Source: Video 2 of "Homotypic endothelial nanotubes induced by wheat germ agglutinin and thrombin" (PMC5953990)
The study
The authors use cultured human umbilical vein endothelial cells (HUVECs) to study tunneling nanotubes (TNTs), thin extensions that connect remote cells. They ask what triggers homotypic (endothelial-to-endothelial) TNTs, how they form, and what they might do.

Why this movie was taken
It belongs to the live calcium imaging experiments. HUVECs are loaded with the calcium dye Fluo-4 (brighter when intracellular calcium rises), and a cell is mechanically stimulated with a polished glass pipette on a microinjection system. Two views of the same field are side by side: bright field on the left, with the pipette entering from the top, and Fluo-4 epifluorescence (grey) on the right. The methods give one image every 2 s; 61 frames would be about 2 min, but no clock or scale bar is printed. The moment of stimulation is not marked, and no lectin or thrombin treatment is stated for this movie.

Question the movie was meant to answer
After one cell is mechanically stimulated, does intracellular calcium change in that cell and in others in the field, connected or unconnected, and where and when?

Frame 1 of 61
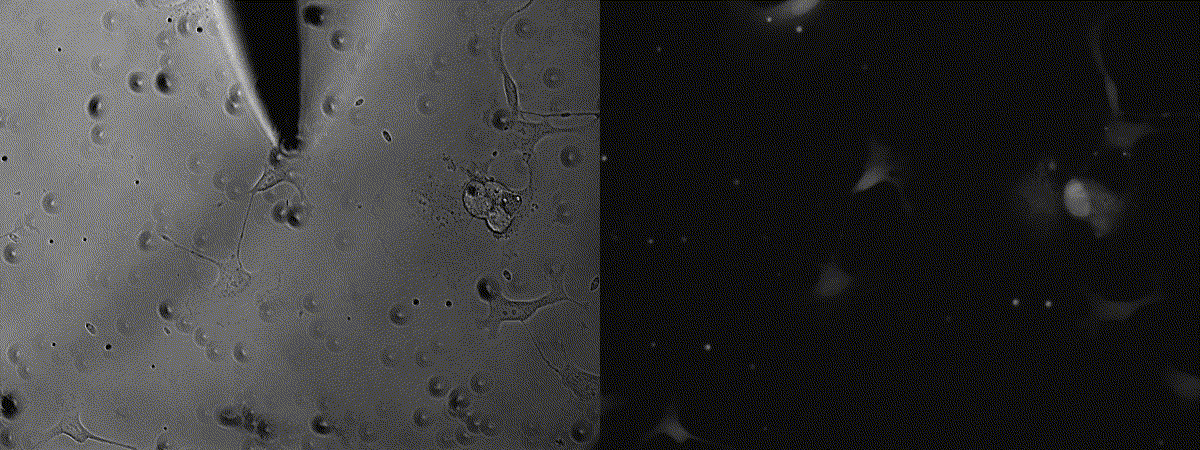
These are sparsely plated endothelial cells, so a signal has few routes from one to another. The cell at the pipette tip is joined by a long, thin process to a neighbour whose body lies several cell widths away. Whether this is a tunneling nanotube with a continuous membrane and cytoplasm, or only a drawn-out extension touching the neighbour, bright field cannot say.

Endothelial cells are known to keep cytosolic calcium near 100 nM by pumping it out and into the ER. Deforming the membrane can admit calcium through stretch-sensitive channels or a small tear, and IP3 can then release the ER store. A neighbour could respond through calcium or IP3 passing along the connection, or through ATP released into the medium. The unconnected cells help separate these routes, since diffusing ATP could reach them too.

For now the system looks at rest: Fluo-4 is dim in both the target and its partner, and the process between them carries no clear signal. The target is somewhat brighter, but with a single-wavelength dye this may reflect thickness or loading, or slight early contact. The brighter, rounded, granular cells nearby are probably thick or damaged, so their signal need not mean a response. Each cell's own later change is what matters.

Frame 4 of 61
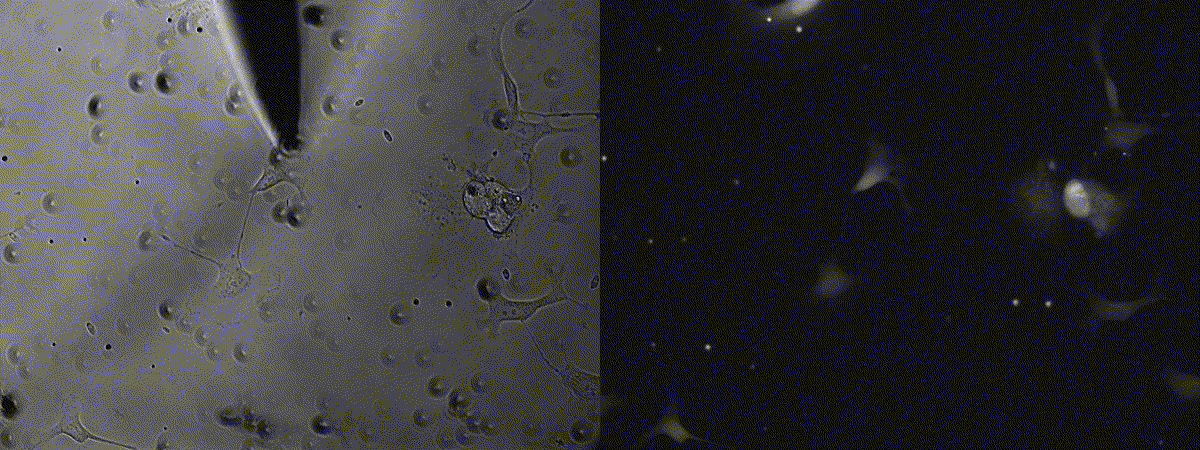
The endothelial cells are still at calcium rest about 6 s in, with no sign that the target has been stimulated. Fluo-4 looks slightly brighter in the target, its partner, the unconnected cells and the granular, rounded cells alike, but it rises and falls from image to image in step across the field, even in cell-free specks. That points to uneven illumination or exposure rather than calcium, since a real response should start in one cell and reach others later.

The target keeps its shape beside the pipette, so its membrane has probably not been deformed enough to open a calcium entry route. Faint Fluo-4 along the process to the partner is just discernible when the whole field is brighter. It may mean that the process contains dye-loaded cytoplasm, but it does not show that the two cells' cytoplasm is continuous, or that calcium is moving between them.

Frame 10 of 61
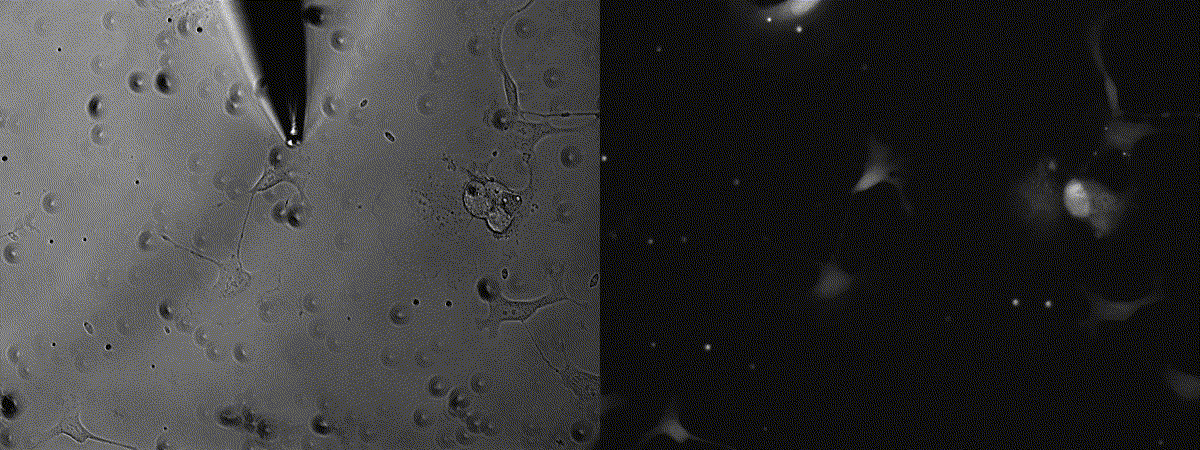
The target and its partner remain at calcium rest about 18 s in, even though the stimulus is now approaching. The pipette tip sharpens in two steps, around frames 8 and 10, while the cells stay equally in focus. It is therefore probably being lowered from the medium toward the target cell's plane. The earlier tip was likely still above the cell, which makes early contact a less likely reason for the target's slightly higher Fluo-4 signal; dye loading or thickness fits better.

The target keeps its outline, and its process to the partner is neither bent nor slackened, so no force seems to have reached the membrane or cytoskeleton. Fluo-4 in the target, partner and most unconnected cells changes no more than the shared flicker, so any fluid movement caused by the pipette has not raised their calcium detectably. The exception is a thick cell cropped by the edge of the field, beside the pipette shaft. It has brightened steadily by roughly 12% over these 12 s, without steps matching the pipette's, so its calcium is probably drifting up by itself. A true response to contact must therefore stand out as an abrupt change.

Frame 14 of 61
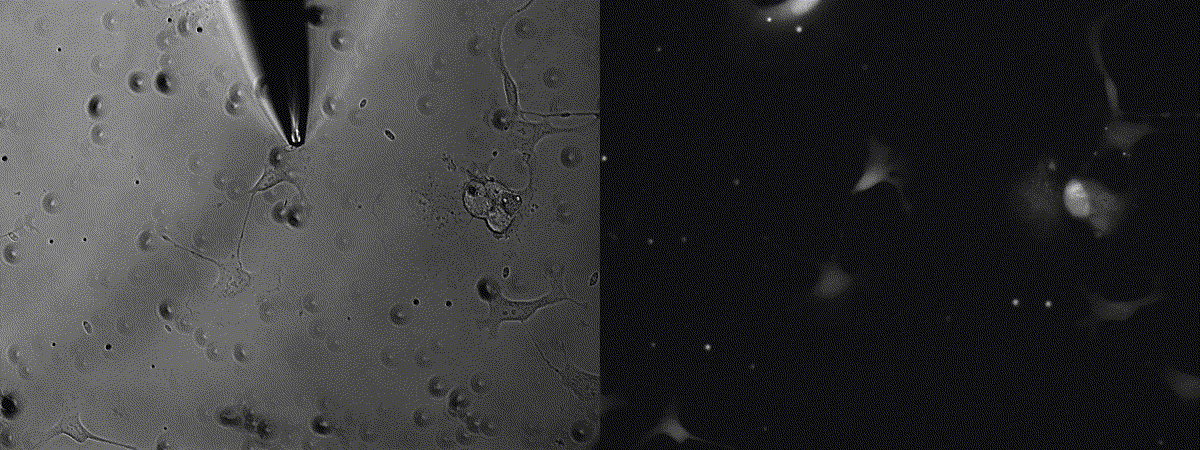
The target and partner stay at calcium rest through about 26 s, although the pipette has taken another step toward the target. The tip changes abruptly between frames 12 and 13, ending slightly closer with its end in sharper outline, then holds, so it has probably been lowered again. Fluo-4 shows the target's thin upper margin reaching nearly to the tip, farther than its thick body suggests in bright field. Light contact with this flat edge therefore cannot be excluded.

If the tip is touching, the force has not been enough to open a detectable calcium entry route: over the two images since the step, the target brightens no more than the shared flicker, and neither its body nor the process to its partner is displaced. A membrane tear would be expected to let calcium flood in within one image interval, so the membrane is probably intact. The partner is also unchanged, giving no sign of a signal through the process. The cropped cell by the shaft keeps brightening at about its earlier pace, so that rise is independent of this step.

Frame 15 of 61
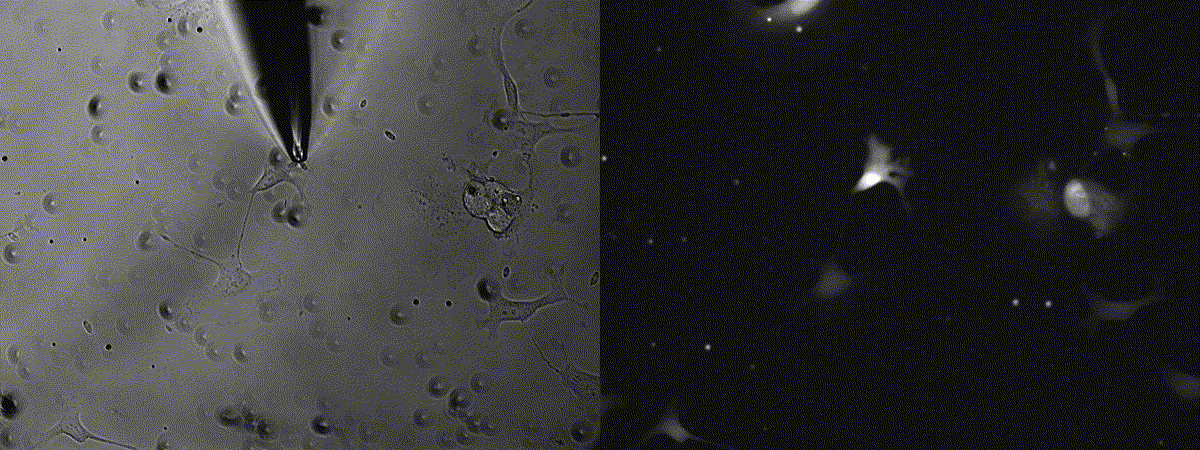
The target endothelial cell has now responded: its cytosolic calcium rises sharply by about 28 s, within one 2 s interval, as the pipette advances onto its thin upper margin. Fluo-4 jumps about fourfold there, whereas the other cells show no comparable jump, so this is not the shared flicker. The timing points to mechanical contact as the trigger.

The response is caught while it is still spreading. The margin and short projections beside the tip are already at their full level, the body is close to it, but the end of the cell's trailing extension has hardly changed, and only the first stretch of the process brightens slightly. Calcium therefore probably entered or was released near the contact and is moving outward, reaching the narrow, distant parts last. Stretch-sensitive channels, a small tear and IP3-driven ER release could each contribute; one image cannot separate them. The body looks brightest mainly because it is thick and was brightest at rest. The cell keeps its outline and dye, which argues against gross rupture.

The partner has not brightened, so far confining the sharp response to the touched cell.

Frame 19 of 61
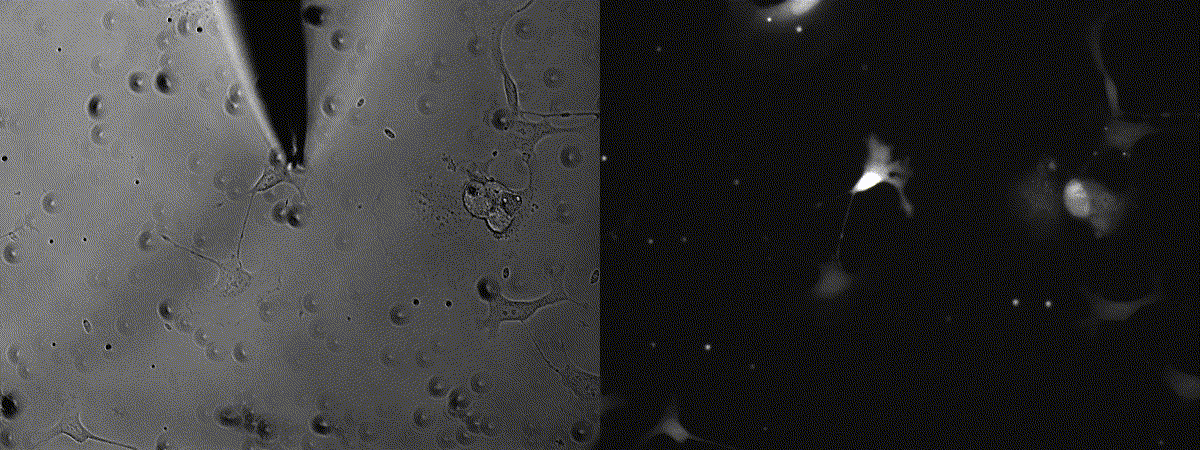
The calcium rise has spread from the target's body into its extensions and along the process to the partner. Fluo-4 in the body levels off by about 30 s, while the end of the trailing extension climbs until about 36 s. In the process a front can be followed: about half its length is bright at 30 s, the stretch with the small bead at 32 s, and the end at the partner by 32–34 s. The process therefore probably contains cytoplasm continuous with the target's, and calcium crosses it in roughly 4–6 s, by diffusion perhaps helped by local release or entry. The bead could be a thicker spot or a store. In retinal epithelial cells, a touched cell's signal was likewise seen to cross the cell and then enter the nanotube (PMC3310865).

The partner's body has risen by only a few percent, so calcium has reached its edge without a clear response inside. The junction may be closed, or the amount delivered may be too small or still building up.

At about 36 s the pipette tip blurs, taking on the out-of-focus look it had before it was lowered, so it has probably been lifted off after about 8 s of contact. The target keeps its outline and dye, and its calcium does not fall at once.

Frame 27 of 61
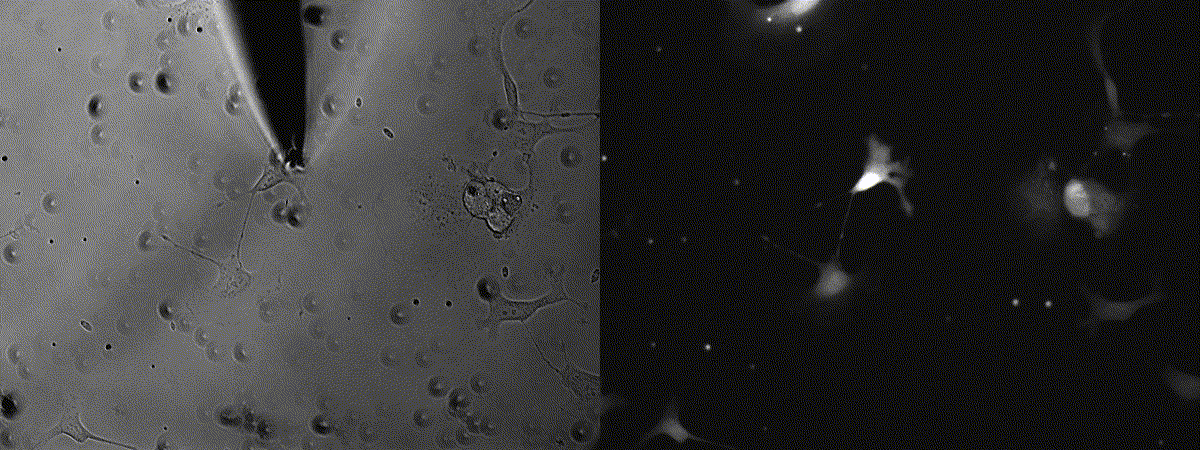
The connected partner now responds: its cytosolic calcium starts to rise clearly at about 44 s and is still climbing at 52 s. Fluo-4 brightens in its body and in a second extension pointing away from the target. The partner lags the target by about 16 s, and the brightening of the process by about 10–12 s. In retinal epithelial cells joined by nanotubes, the connected cell responded after about 15 s at the earliest (PMC3310865).

This order fits a signal travelling through the process. Calcium or IP3 probably seeped through until IP3 receptors in the partner's ER began releasing stored calcium. The far extension appears in the same image as the body's first clear rise, which favours release within the partner over slow filling with calcium or dye from the target, so the junction is probably not fully closed. ATP remains possible, because the partner is also the nearest clear neighbour. A delayed pull on the process is less likely, as it stays straight and in place.

The target has begun to recover: from about 46 s Fluo-4 falls in its thin margin and trailing extension, by about a tenth of the rise. Not every unconnected cell is quiet. The cropped cell is still climbing, and a spread cell well beyond the partner has gained about 20%, mostly since 28 s. These rises are slow and smooth, unlike the partner's.

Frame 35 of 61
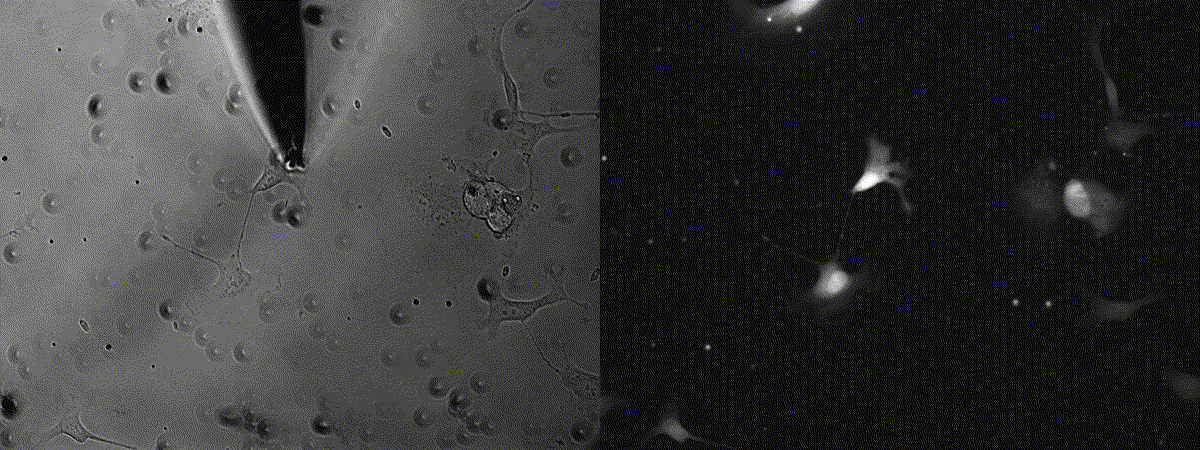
The partner's calcium response has moved from a slow climb to a full, cell-wide rise. Fluo-4 creeps up until about 52 s, steepens sharply between 52 and 58 s, and then holds near its peak from 62 to 68 s; the thin, flat margins on the side away from the target follow the body slightly later. This acceleration fits a threshold being crossed, with IP3 receptors recruiting one another to empty the ER store; steady leakage through the process would probably give a more gradual rise. The brightest oval is probably the nucleus, which calcium enters through its pores, though thickness and dye loading also contribute.

The target keeps recovering while its partner peaks: Fluo-4 in its thin margin has lost nearly a third of its rise, and the saturated part of its body shrinks while its shape holds, probably as pumps clear calcium. The two cells' calcium is thus moving in opposite directions.

Most unconnected cells change little. The cropped cell near the shaft is levelling off about a third above its starting level, but its rise began before contact and so cannot be taken as a response. The spread cell beyond the partner has crept up to nearly 30% above rest. ATP is therefore not excluded, although neither cell shows the partner's abrupt rise.

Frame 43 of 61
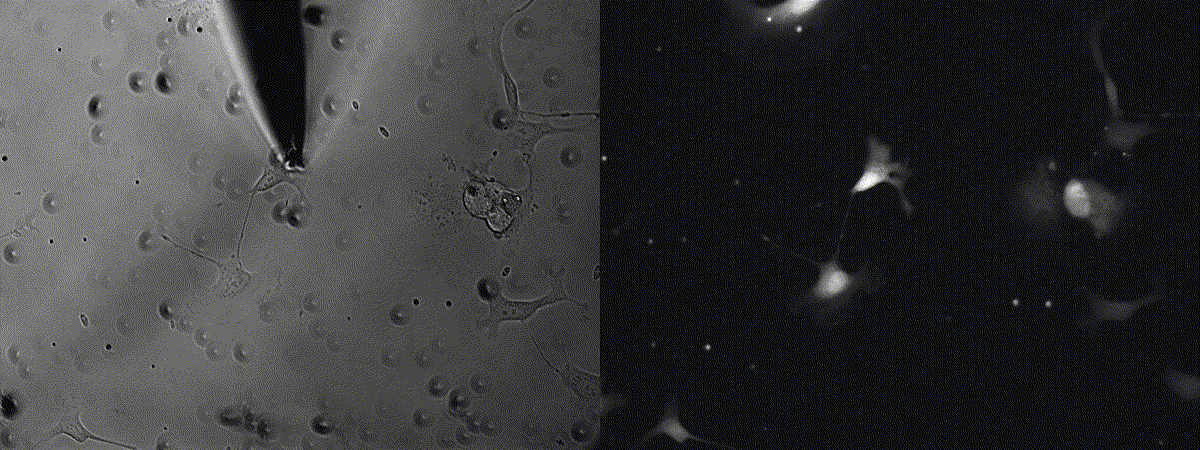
Both connected endothelial cells are now in slow decline, with no second rise between 68 and 84 s. The target is further along: Fluo-4 in its thin margin falls from about 70% to under 60% of its peak rise, while the partner, which peaked later, loses less than a tenth. Once the ER has released its store, the level depends on pumps clearing calcium against any continued entry. Store-operated channels, known to sustain endothelial signals, could provide that entry. The tip still looks raised, so lasting pressure is an unlikely source of the target's remaining signal.

The unconnected cells do not give one answer. The nearest spread one, less than twice as far from the tip as the partner, changes little. Because diffusion time grows with distance squared, ATP should have reached it about 48 s after contact, near 76 s, so its silence favours the process as the route, although diluted or degraded ATP could also fail. Yet the spread cell beyond the partner, about 2.6 times as far from the tip as the partner, is nearly 40% above rest, and another at the edge of the field has been brightening faster since about 68 s. These do not follow the order of distance expected for ATP spreading from the target, so spontaneous drift or local relay is possible. The cropped cell has stopped rising.

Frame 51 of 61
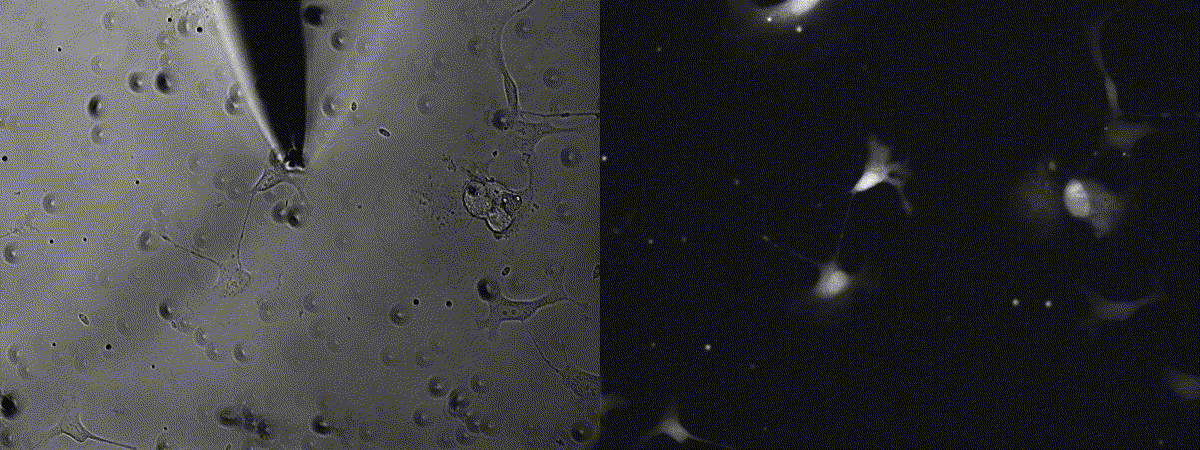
Both connected endothelial cells continue their slow recovery between 84 and 100 s, with pumps probably clearing calcium slightly faster than it enters. In the partner, recovery has sped up: Fluo-4 falls from about 92% to 76% of its peak rise in the nuclear region, and by a similar share in the thin margins, so calcium seems to fall throughout the cell rather than from the edge inward. The target's decline is slowing, and its thin margin is now about half way back to rest. Bleaching may contribute to both, but stable specks lose only a few percent.

The partner shows no second rise or oscillation. In other work, endothelial cells under sustained agonist often oscillate, so this single response suggests a brief trigger, in keeping with the short contact, though the recording is short. Its fading also argues against steady accumulation of dye from the target as the cause of its brightening.

The process stays straight and attached, so the cells could still exchange signals, though none is visible travelling along it. The nearest unconnected spread cell still shows no rise, but the two beyond the partner keep brightening slowly, so late changes outside the connected pair do occur. The cropped cell is fading again.

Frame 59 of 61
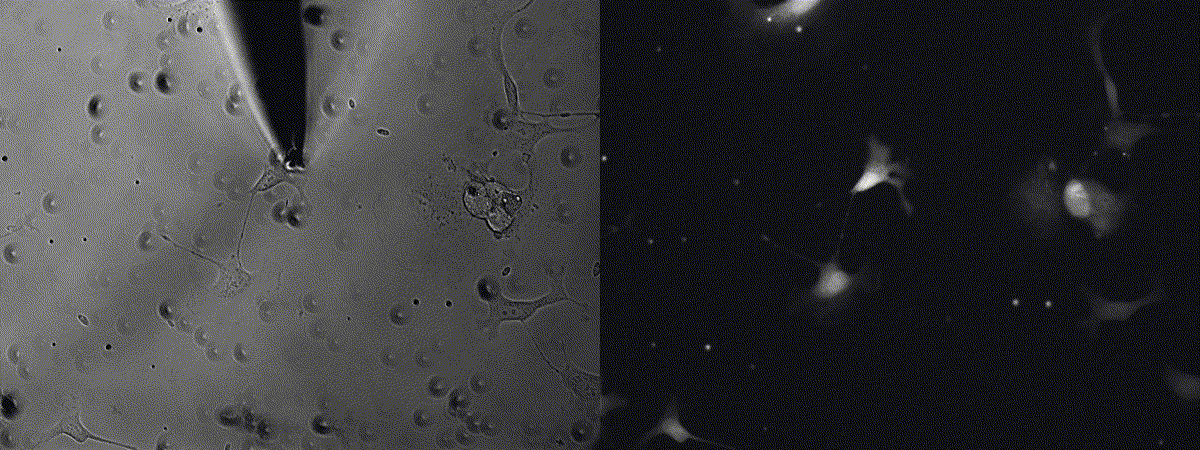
The connected pair is still recovering at about 116 s, and neither cell has been triggered again. Fluo-4 in the partner falls to about 64% of its peak rise, in both the nuclear region and the thin margins, while the bright, granular unconnected cell stays about as bright. The partner's fading is therefore probably a real fall in calcium as pumps outpace entry, with bleaching a smaller part. The target has almost levelled off, its thin margin holding a little under half of its rise. That region is far from saturation, so the plateau is real: clearance and entry are nearly balanced there, perhaps through store-operated channels or a small lasting leak. Neither cell has returned to rest about 88 s after contact.

The order of target, process, then partner still favours signalling through the connection. However, this is one pair, and calcium outside it is not constant: the two spread cells beyond the partner are still brightening, one by about half and the cell cut by the field's edge by more, whereas the nearest unconnected spread cell has not risen. Their slow course is unlike the partner's, but the movie does not explain it. Nor does it identify what crossed, or whether the process is a true tunneling nanotube.

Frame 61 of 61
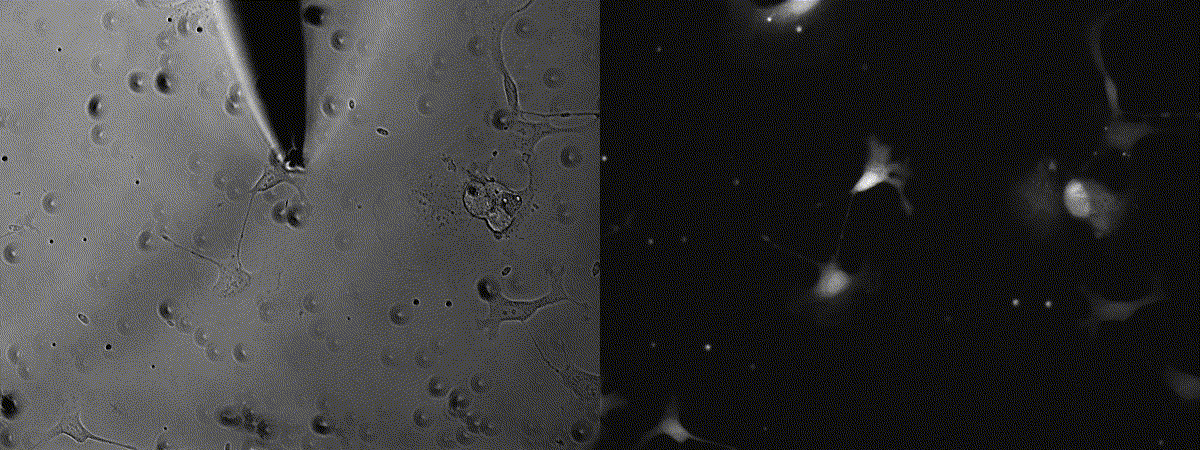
The connected pair has barely changed over these last 4 s: the target holds its level, while the partner continues to fade by about 1% per image. Both cells still sit above rest at about 120 s, roughly 92 s after contact, the target's thin margin at just under half of its rise and the partner's nuclear region at just over 60%. In the target this suggests that pumps are nearly balanced by continued entry, perhaps through store-operated channels; in the partner, clearance still has the upper hand. The recording ends before showing whether either cell recovers fully.

The target keeps its outline and dye, so it has probably survived without a large, lasting tear. The process stays attached, and its small bead has kept its place since the process first lit up, more like a fixed thickening than cargo in transit.

Most unconnected cells end the movie within about 15% of rest, but the spread cell beyond the partner ends about 50% brighter and the one cut by the field's edge nearly twice as bright. Across the whole recording, the abrupt calcium rises stayed within the touched cell and its connected partner, as expected if the process carried the signal, while slow rises also occurred elsewhere.

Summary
Resting endothelial cells keep cytosolic calcium low by pumping it out and into the ER, so a brief entry or store release can act as a signal. Target and partner stayed at rest until about 26 s. At about 28 s the pipette advanced onto the target's thin margin, and calcium rose there within one 2 s interval, probably through stretch-sensitive channels or a small tear, perhaps with ER release. The rise spread outward, filling the trailing extension and crossing the process by 32–34 s. The tip was probably lifted off at about 36 s. The partner's body and far extension began brightening clearly at about 44 s, then rose steeply to a peak near 62 s, as expected if calcium or IP3 crossing the connection triggered its own ER store. The target was declining from about 46 s and the partner after 68 s, probably as pumps outpaced entry. Both remained above rest at 120 s. The process stayed attached. Most unconnected cells changed little, but a few brightened slowly.

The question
Yes: calcium rose in the stimulated cell at about 28 s (frame 15), along its process by 32–34 s (frames 16–18), and in the connected partner from 44 s (frame 23; half-way at about frame 28, peak at frames 32–35). Among unconnected cells, the nearest spread one did not rise. A spread cell beyond the partner drifted up by about 50%, fastest from 28 to 42 s, and one at the field's edge by about 90%, mostly after 68 s. A cropped cell by the shaft rose by about a third, but started before contact, then faded. None rose abruptly, and their order does not follow distance from the target. The movie therefore answers where and when, but how the signal travelled only partly. The order favours the connection, and matches touched retinal epithelial cells joined by nanotubes, where connected cells responded after at least 15 s (PMC3310865). ATP is not excluded, because the partner is also the nearest clear neighbour. One pair without a severed-process control cannot settle the route, the messenger, or whether this is a true tunneling nanotube.

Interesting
The process filled about 10–12 s before the partner responded, although calcium crossed it in only 4–6 s. Most of the delay therefore lay at the junction or in the partner. A restrictive junction, such as gap junctions at the process tip, could cause it, as could slow build-up to threshold. Connexin 43 sits at one end of many nanotubes in retinal epithelial cells (PMC3310865), but is not shown here. Blocking connexins, cutting the process, or adding apyrase to degrade ATP would separate the routes.

The partner rose slowly, then steeply, with its far extension brightening alongside its body. This suggests regenerative ER release rather than passive filling; I am moderately confident. Inhibiting IP3 receptors or emptying the ER with thapsigargin beforehand should remove the steep phase, and faster imaging could locate its origin.

Contact probably lasted only about 8 s, yet calcium stayed raised in both cells for over a minute without oscillating, and the target levelled off at nearly half of its rise. Store-operated entry or a small leak could sustain it; bleaching makes the exact level tentative. Calcium-free medium or an Orai blocker, followed with a ratiometric dye, would test this.

Slow rises in a few distant cells could be spontaneous, light-induced or relayed by ATP. A recording without touching any cell would show how much occurs anyway.

